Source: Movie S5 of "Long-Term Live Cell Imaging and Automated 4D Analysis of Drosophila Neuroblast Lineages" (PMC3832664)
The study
The authors dissociate brains of third-instar Drosophila larvae, plate the cells on coated glass, and film neuroblasts (neural stem cells) and their descendants in primary culture, to follow lineages and measure cell cycle times and nuclear sizes.

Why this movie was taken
It is a long recording of one type II neuroblast lineage in culture. Nuclear GFP (shown in grey) is driven by wor-Gal4 with ase-Gal80, a combination specific to type II lineages. It marks nuclei; when the nuclear envelope breaks down at mitosis the GFP spreads through the whole cell and the signal becomes weaker. Single panel. Spinning-disk confocal stacks (1 µm steps, about 40 µm deep) were taken every 3 min; according to the methods, movies are maximum projections of deconvolved stacks. The printed clock runs from 0 to 22 h 48 min. Scale bar 5 µm. The frames carry no cell-type labels. No mutant or drug treatment is stated.

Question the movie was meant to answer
How do the cells of a type II lineage behave during about a day in culture, including whether and when each divides and how cell sizes compare?

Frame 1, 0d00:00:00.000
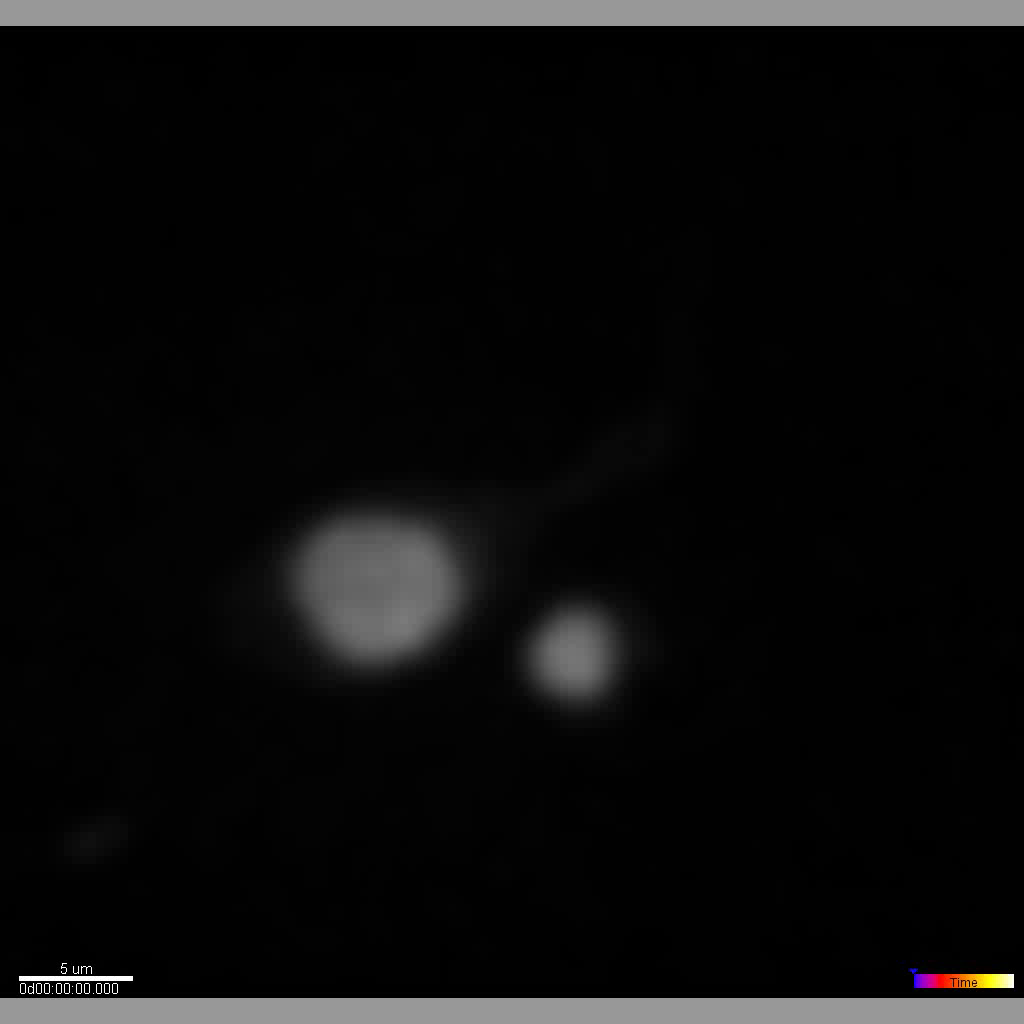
A type II neuroblast builds its lineage by repeated asymmetric division. From work in larval brains, it renews itself and buds off a small daughter that matures over several hours into an intermediate neural progenitor (INP). The INP then divides asymmetrically several times, each time producing a ganglion mother cell that usually divides once into two neurons or glia. wor-Gal4 drives the nuclear GFP, while ase-Gal80 blocks it in Asense-expressing cells, so type I neuroblasts stay dark. Older INPs probably keep GFP they inherited. With the brain's niche and glia removed, the recording tests which divisions these cells still carry out on their own, and on what schedule.

Both labelled cells are in interphase: each holds its GFP in a compact, sharply bounded nucleus, so both nuclear envelopes are intact. The larger nucleus, about 7 µm across, probably belongs to the neuroblast. Its neighbour's, about 4 µm, fits an immature INP or other recent daughter, but size alone cannot settle identity and their kinship has not been witnessed. Very weak signal surrounds the large nucleus and continues into a thin strand, probably a cytoplasmic process holding a trace of GFP, although whose process it is remains unclear.

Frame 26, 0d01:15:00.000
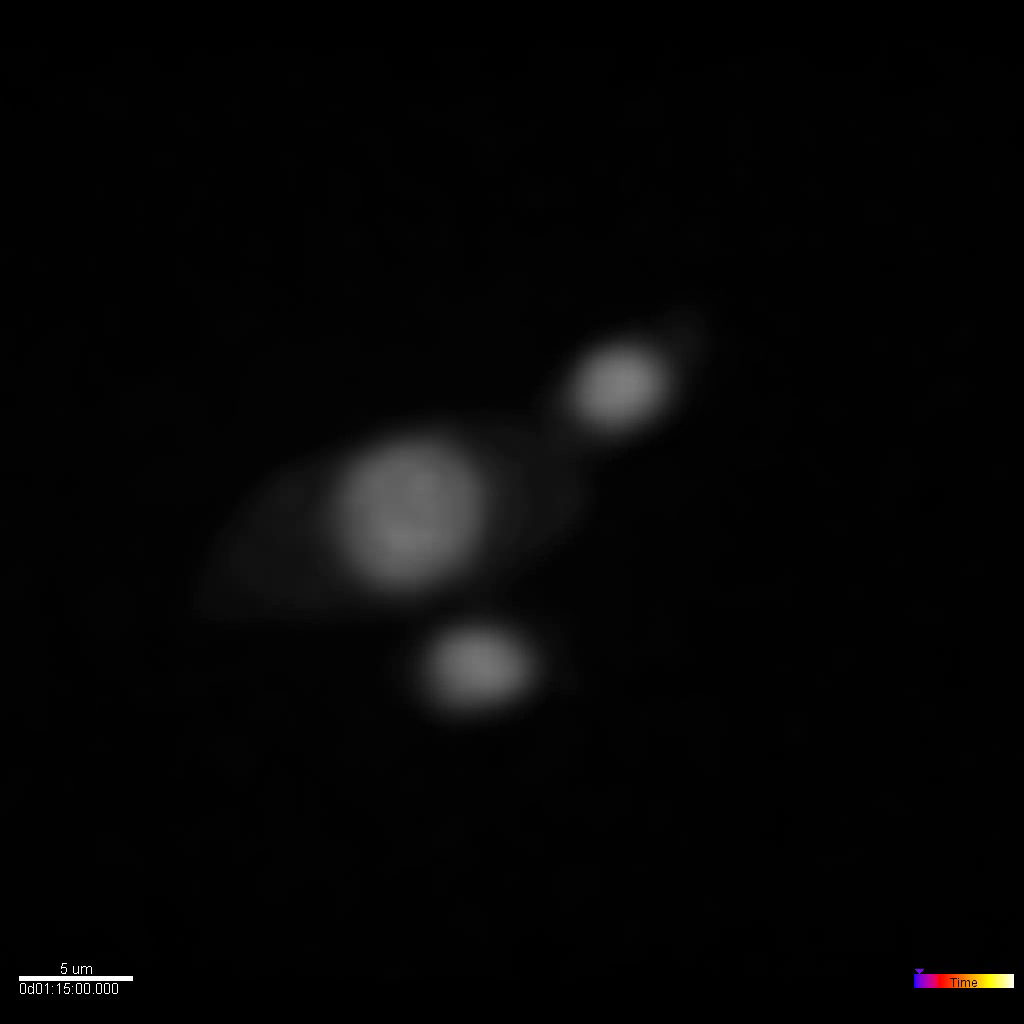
The larger cell has just divided asymmetrically, which, with its size, strongly supports calling it the neuroblast. It was still in interphase at 36 min. By 51 min its nuclear envelope had broken down: GFP had spread, dimmer, through a rounded cell about 10 µm across. The thin process had faded from view before that, so it was probably the neuroblast's own, withdrawn as the cortex stiffened for mitosis.

By 1 h 03 min a small daughter lay on the side where the process had been, and the neuroblast was re-importing GFP into a re-forming nucleus. Now its nucleus is about 6.5 µm, the daughter's about 4 µm, and its faintly labelled cytoplasm has spread out again along the glass. Dividing without its niche, it probably used apical aPKC/Par polarity to shift the spindle and cleavage furrow, sending Numb and Brat into the daughter, a presumed immature INP. The older neighbour stayed in interphase; its similar size fits an earlier daughter.

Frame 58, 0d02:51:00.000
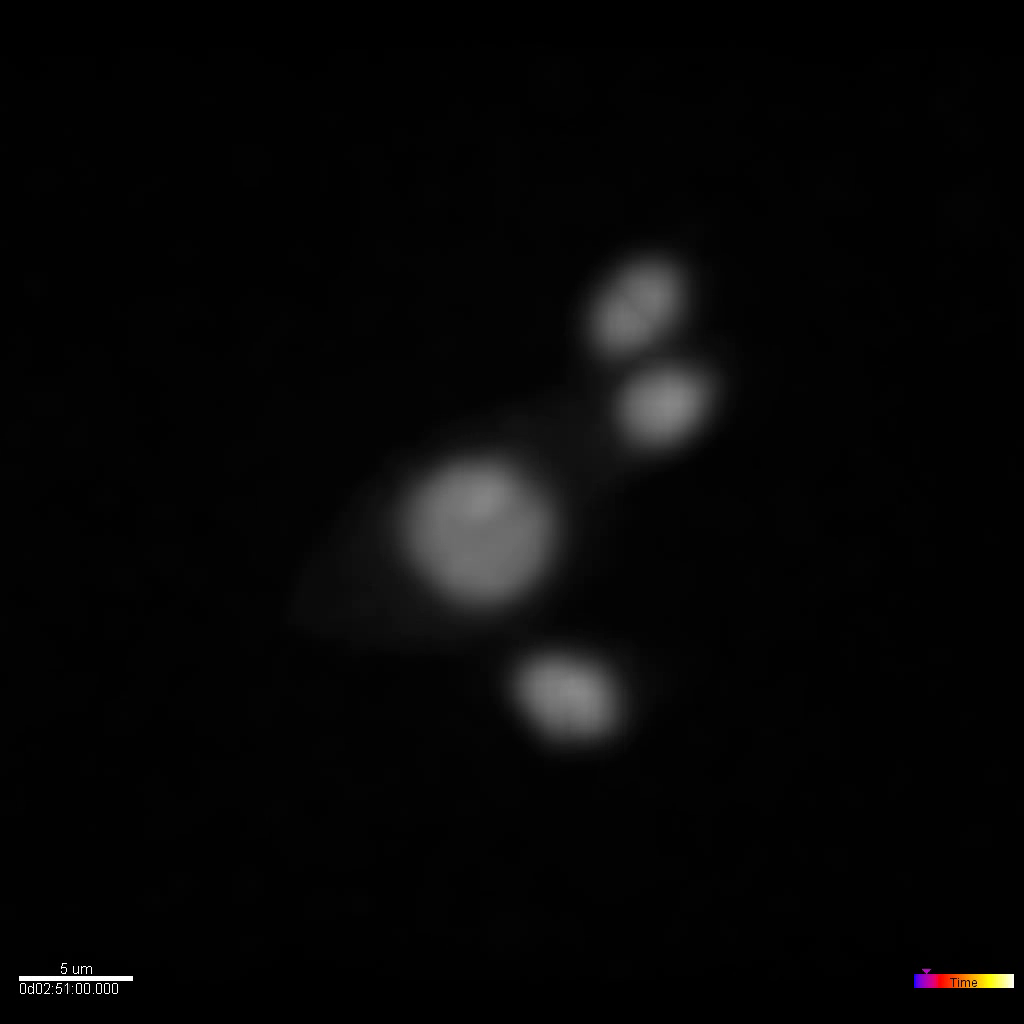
The neuroblast has completed a second asymmetric division and is back in interphase. Its nucleus grew to roughly 7 µm by 1 h 48 min. The cytoplasm it had extended toward its first daughter drew back, and by 2 h 18 min GFP filled a rounded mitotic cell about 10 µm across. That is about 1.5 h after the previous mitosis, so the neuroblast is cycling quickly without its niche.

By 2 h 36 min a new small daughter sat between the neuroblast and the first daughter, which was apparently displaced outward. Repeated budding on one side suggests a retained polarity axis; in other larval neuroblasts, a stable apical centrosome and cues from the last-born daughter help maintain it [PMC6138640]. The new daughter's nucleus was already bright while the neuroblast's was still dim, probably because the neuroblast must clear GFP from much more cytoplasm.

Neither older small cell divided. For the first daughter, this fits INP maturation; the darker band across its still-bright nucleus is probably nucleolus or chromatin excluding GFP.

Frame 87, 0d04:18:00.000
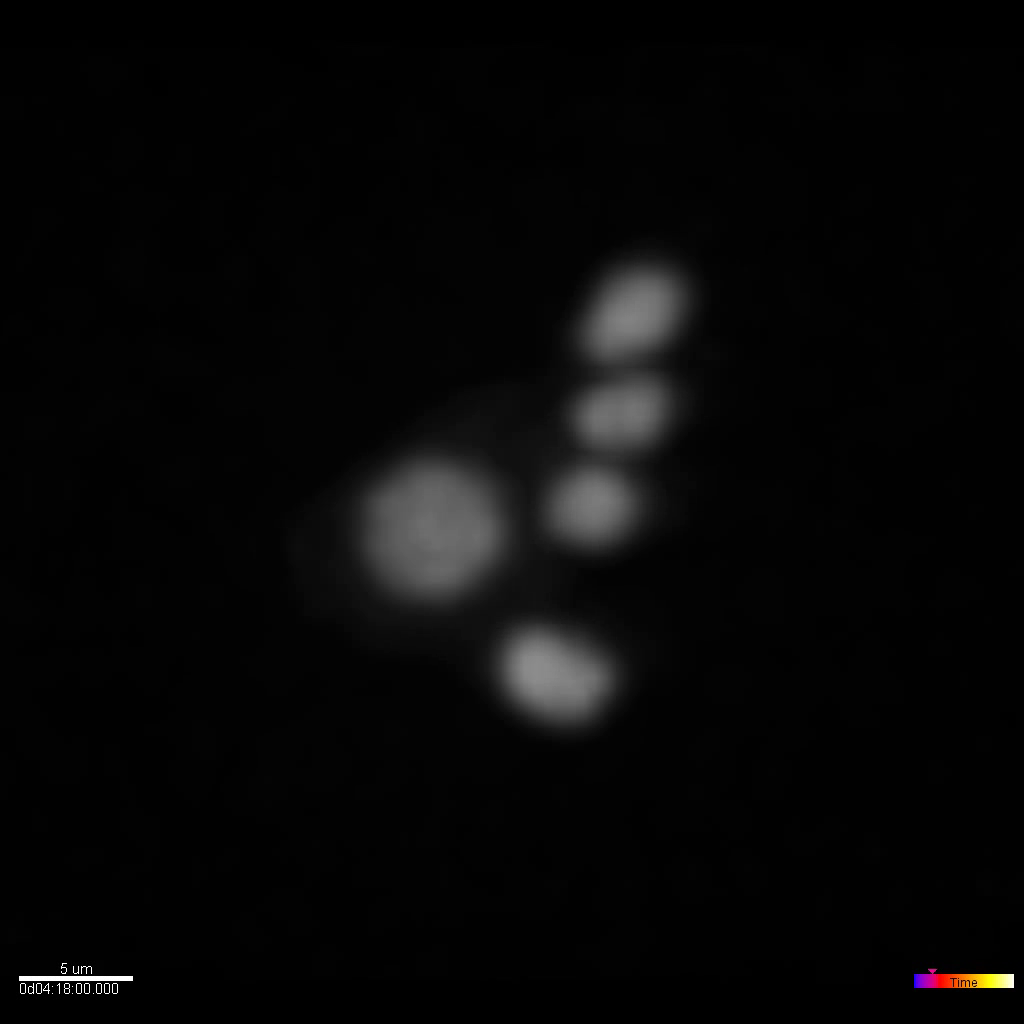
The neuroblast has divided asymmetrically a third time, keeping its roughly 1.5 h rhythm: its envelope was intact at 3 h 36 min, and by 3 h 48 min GFP filled a rounded mitotic cell again about 10–11 µm across. Reaching a similar size at each mitosis suggests that growth replaces most of the volume given away, probably fuelled by insulin/TOR signalling and nutrients in the medium.

By 4 h 03 min the third daughter lay beside the neuroblast, next to the second, and the three now form a chain with the oldest outermost. The birth site has shifted slightly toward the older neighbour, so the polarity axis is largely retained but not rigidly fixed. Again the daughter's nucleus refilled first; by 4 h 18 min the neuroblast's measures about 6 µm and the daughter's 4 µm.

None of the older small cells divided. The first daughter, just over 3 h old, is probably still maturing; in larval brains INPs take several hours before dividing.

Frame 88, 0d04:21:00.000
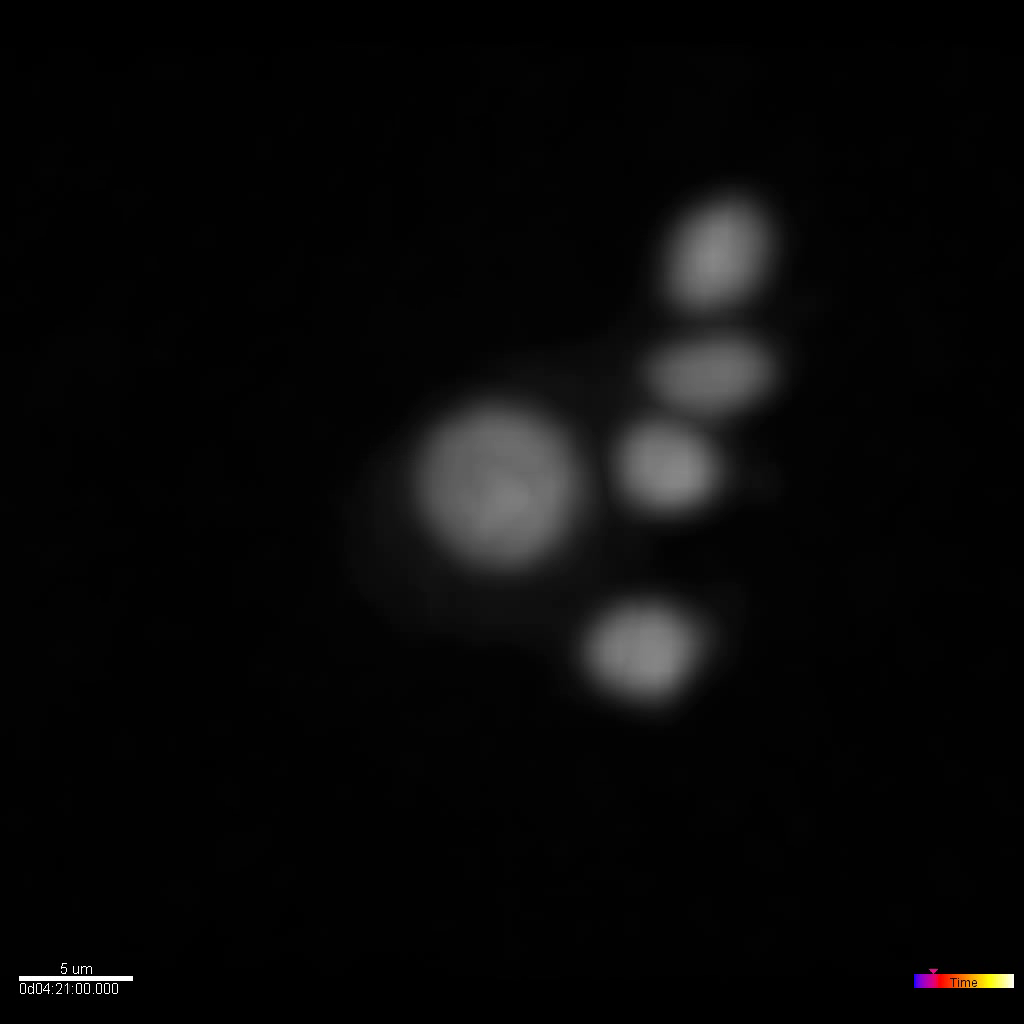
The lineage stays in interphase: no cell divides, and all five nuclei keep their GFP sharply enclosed. The neuroblast is still refilling its nucleus after its third division. Its nuclear GFP rises only slightly, in line with the previous frames, so there is no sign that a long stretch of the cycle has been skipped.

The sudden enlargement is therefore probably not growth. The neuroblast's nucleus appears to widen from about 6.1 to 7.0 µm, but most daughter nuclei, and the distances between cells, expand at the same moment while the whole group shifts by about 4 µm. A step in the cells' height relative to the viewpoint would enlarge everything together, and three minutes is too short for such growth.

The second daughter's nucleus does look longer and the older neighbour's rounder, so slight rolling of individual cells is possible. The daughters keep their chain order beside the neuroblast, suggesting they adhere to one another or to the glass.

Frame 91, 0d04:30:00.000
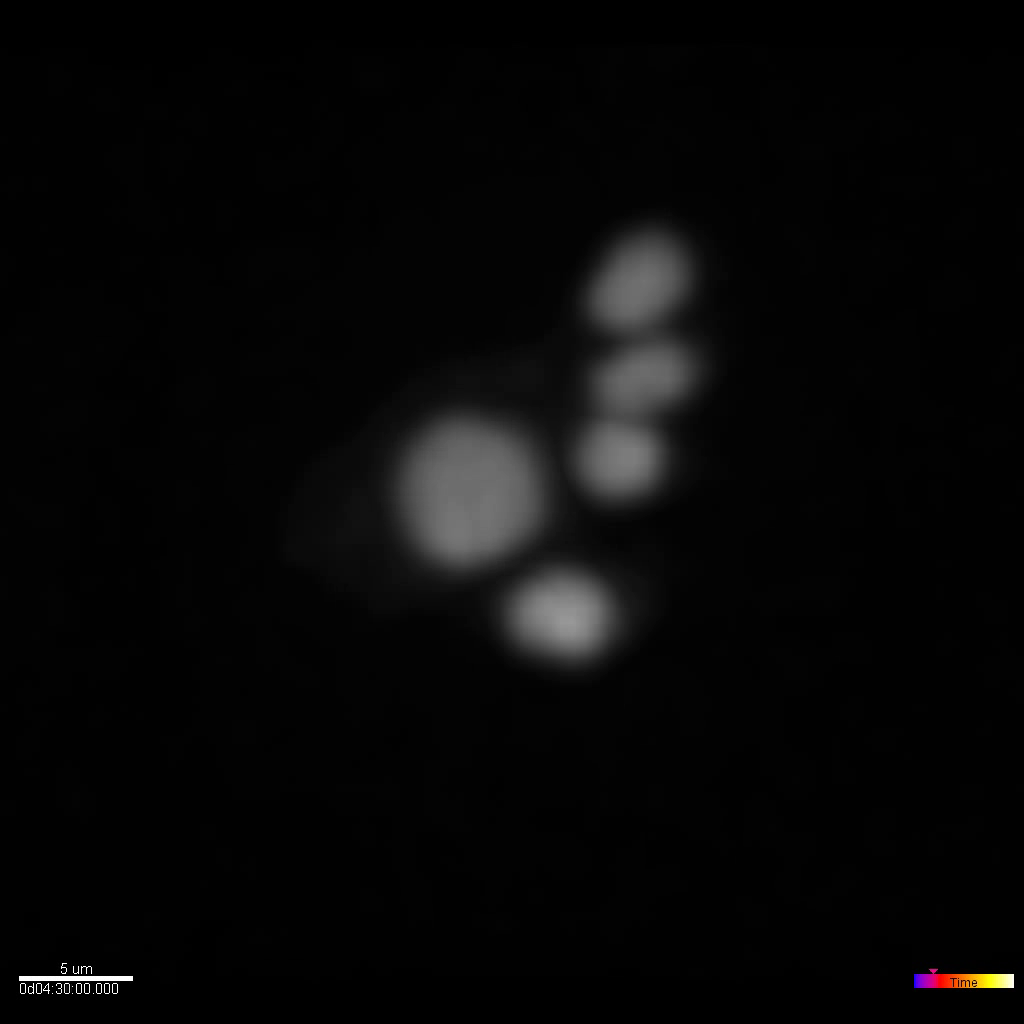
The lineage stays in interphase, with every nucleus keeping its GFP enclosed, so no cell has entered mitosis. The neuroblast nucleus is back to roughly 6.5 µm and several daughter nuclei also look smaller. Since the spacings shrink with them, much of the apparent tightening is the brief enlargement of the view relaxing rather than contraction of the group.

Some real movement probably remains. Compared with 4 h 18 min, before the enlargement, the daughter chain is only slightly shorter, about 8.5 to 7.7 µm, and keeps its order. The older neighbour, however, now lies about 6.7 µm from the neuroblast, nucleus centre to centre, down from 8.3 µm. Cell crawling, actomyosin tension or adhesion, perhaps through E-cadherin, could bring them together, although unlabelled membranes leave the contacts unseen. The neuroblast's faint cytoplasm reaches a little farther on the side opposite the daughters, so it is still spreading.

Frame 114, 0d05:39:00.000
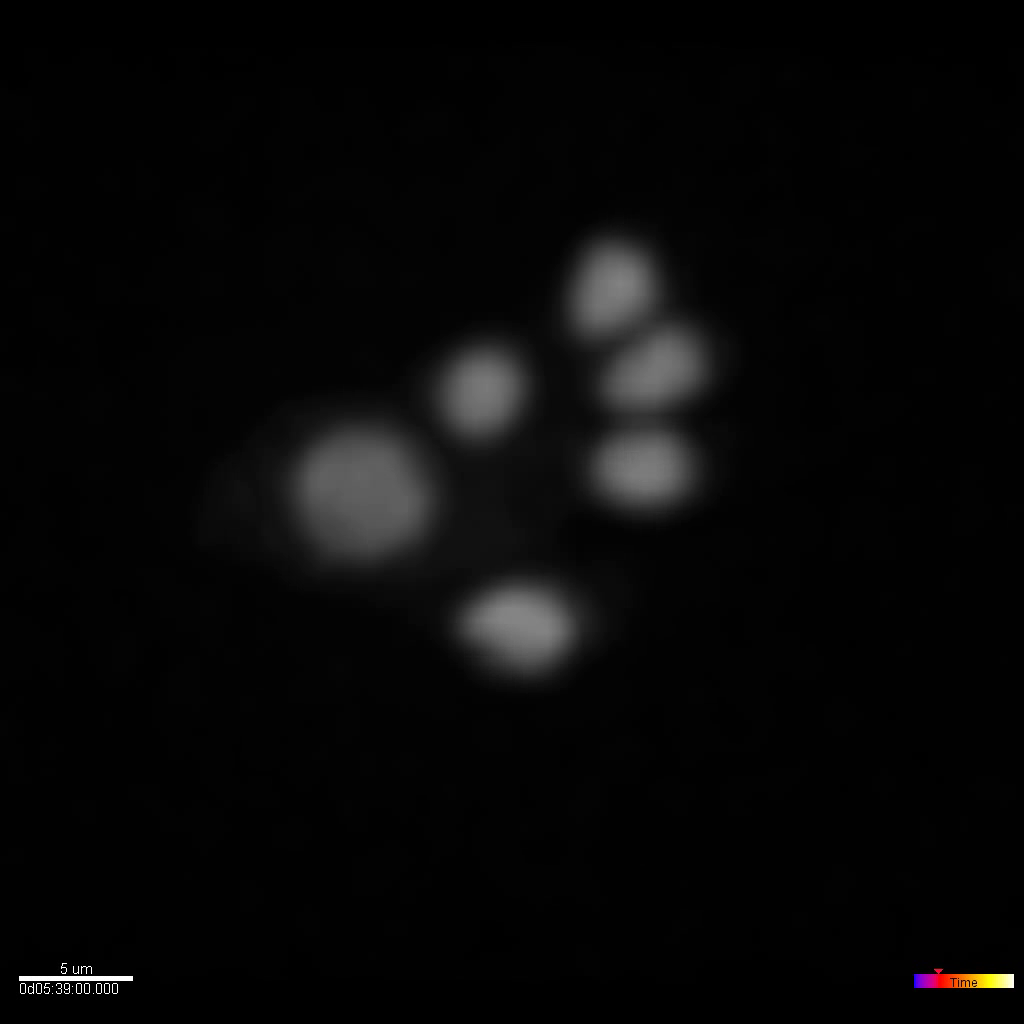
The neuroblast has divided asymmetrically a fourth time. Its envelope was intact at 5 h 06 min and its spread cytoplasm was drawing in; by 5 h 12 min GFP filled a rounded mitotic cell, again about 10 µm across. That is about 84 min after the previous breakdown, matching earlier cycles.

As the neuroblast rounded, the older neighbour's nucleus flattened alongside it, then became rounder by 5 h 27 min, when the new daughter was present. Mitotic cortical tension and pressure probably squeezed the neighbour.

The fourth daughter (nucleus about 4 µm) lies toward the first two daughters rather than beside the third, so the division axis has swung back from the older neighbour. The neuroblast nucleus, now about 6 µm, has moved away from the older cells, reversing the neighbour's earlier approach, while its faint cytoplasm spreads again between them. No older cell divided, including the first daughter at about 4.7 h.

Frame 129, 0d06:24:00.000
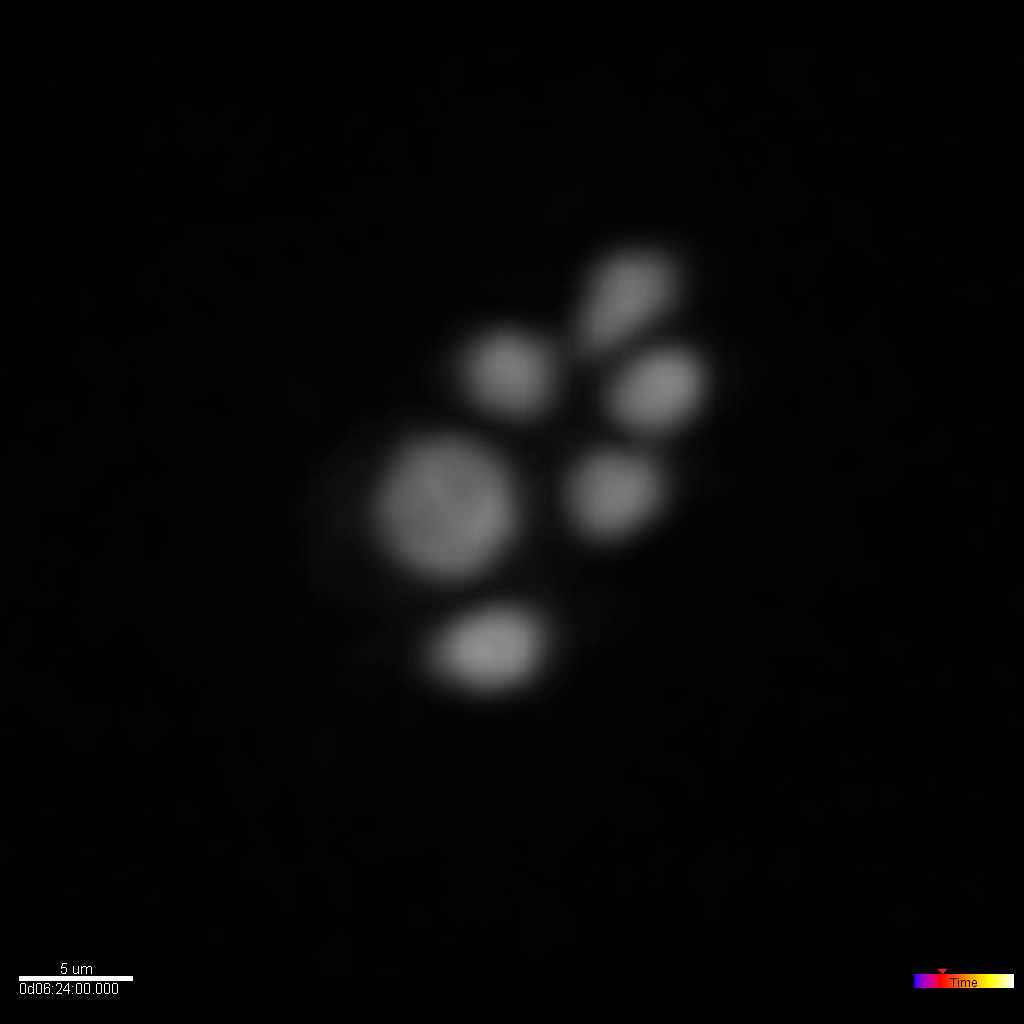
The neuroblast is late in its fifth cycle and still in interphase, with its GFP held inside an intact nucleus. About 72 min have passed since its last envelope breakdown, so if the roughly 84–90 min rhythm holds, it should divide in about 10–20 min. It is already moving back among its relatives: its nucleus closes from about 12 to 7.5 µm from the third daughter's and from 9 to 6.6 µm from the older neighbour's, mostly after 6 h 09 min. The faint cytoplasm spread between them draws in meanwhile, probably an early actomyosin contraction before mitotic rounding, although adhesion or crawling could also bring the cells together. The fourth daughter stays beside it.

The neighbour's nucleus repeatedly turns wedge-shaped and then rounder with no mitosis under way, which weakens my earlier claim that mitotic pressure squeezed it. The first daughter's nucleus also varies, now tapering toward the cluster; motility or local crowding may deform both.

No small cell divided. The first daughter, now about 5.4 h old, is probably still maturing.

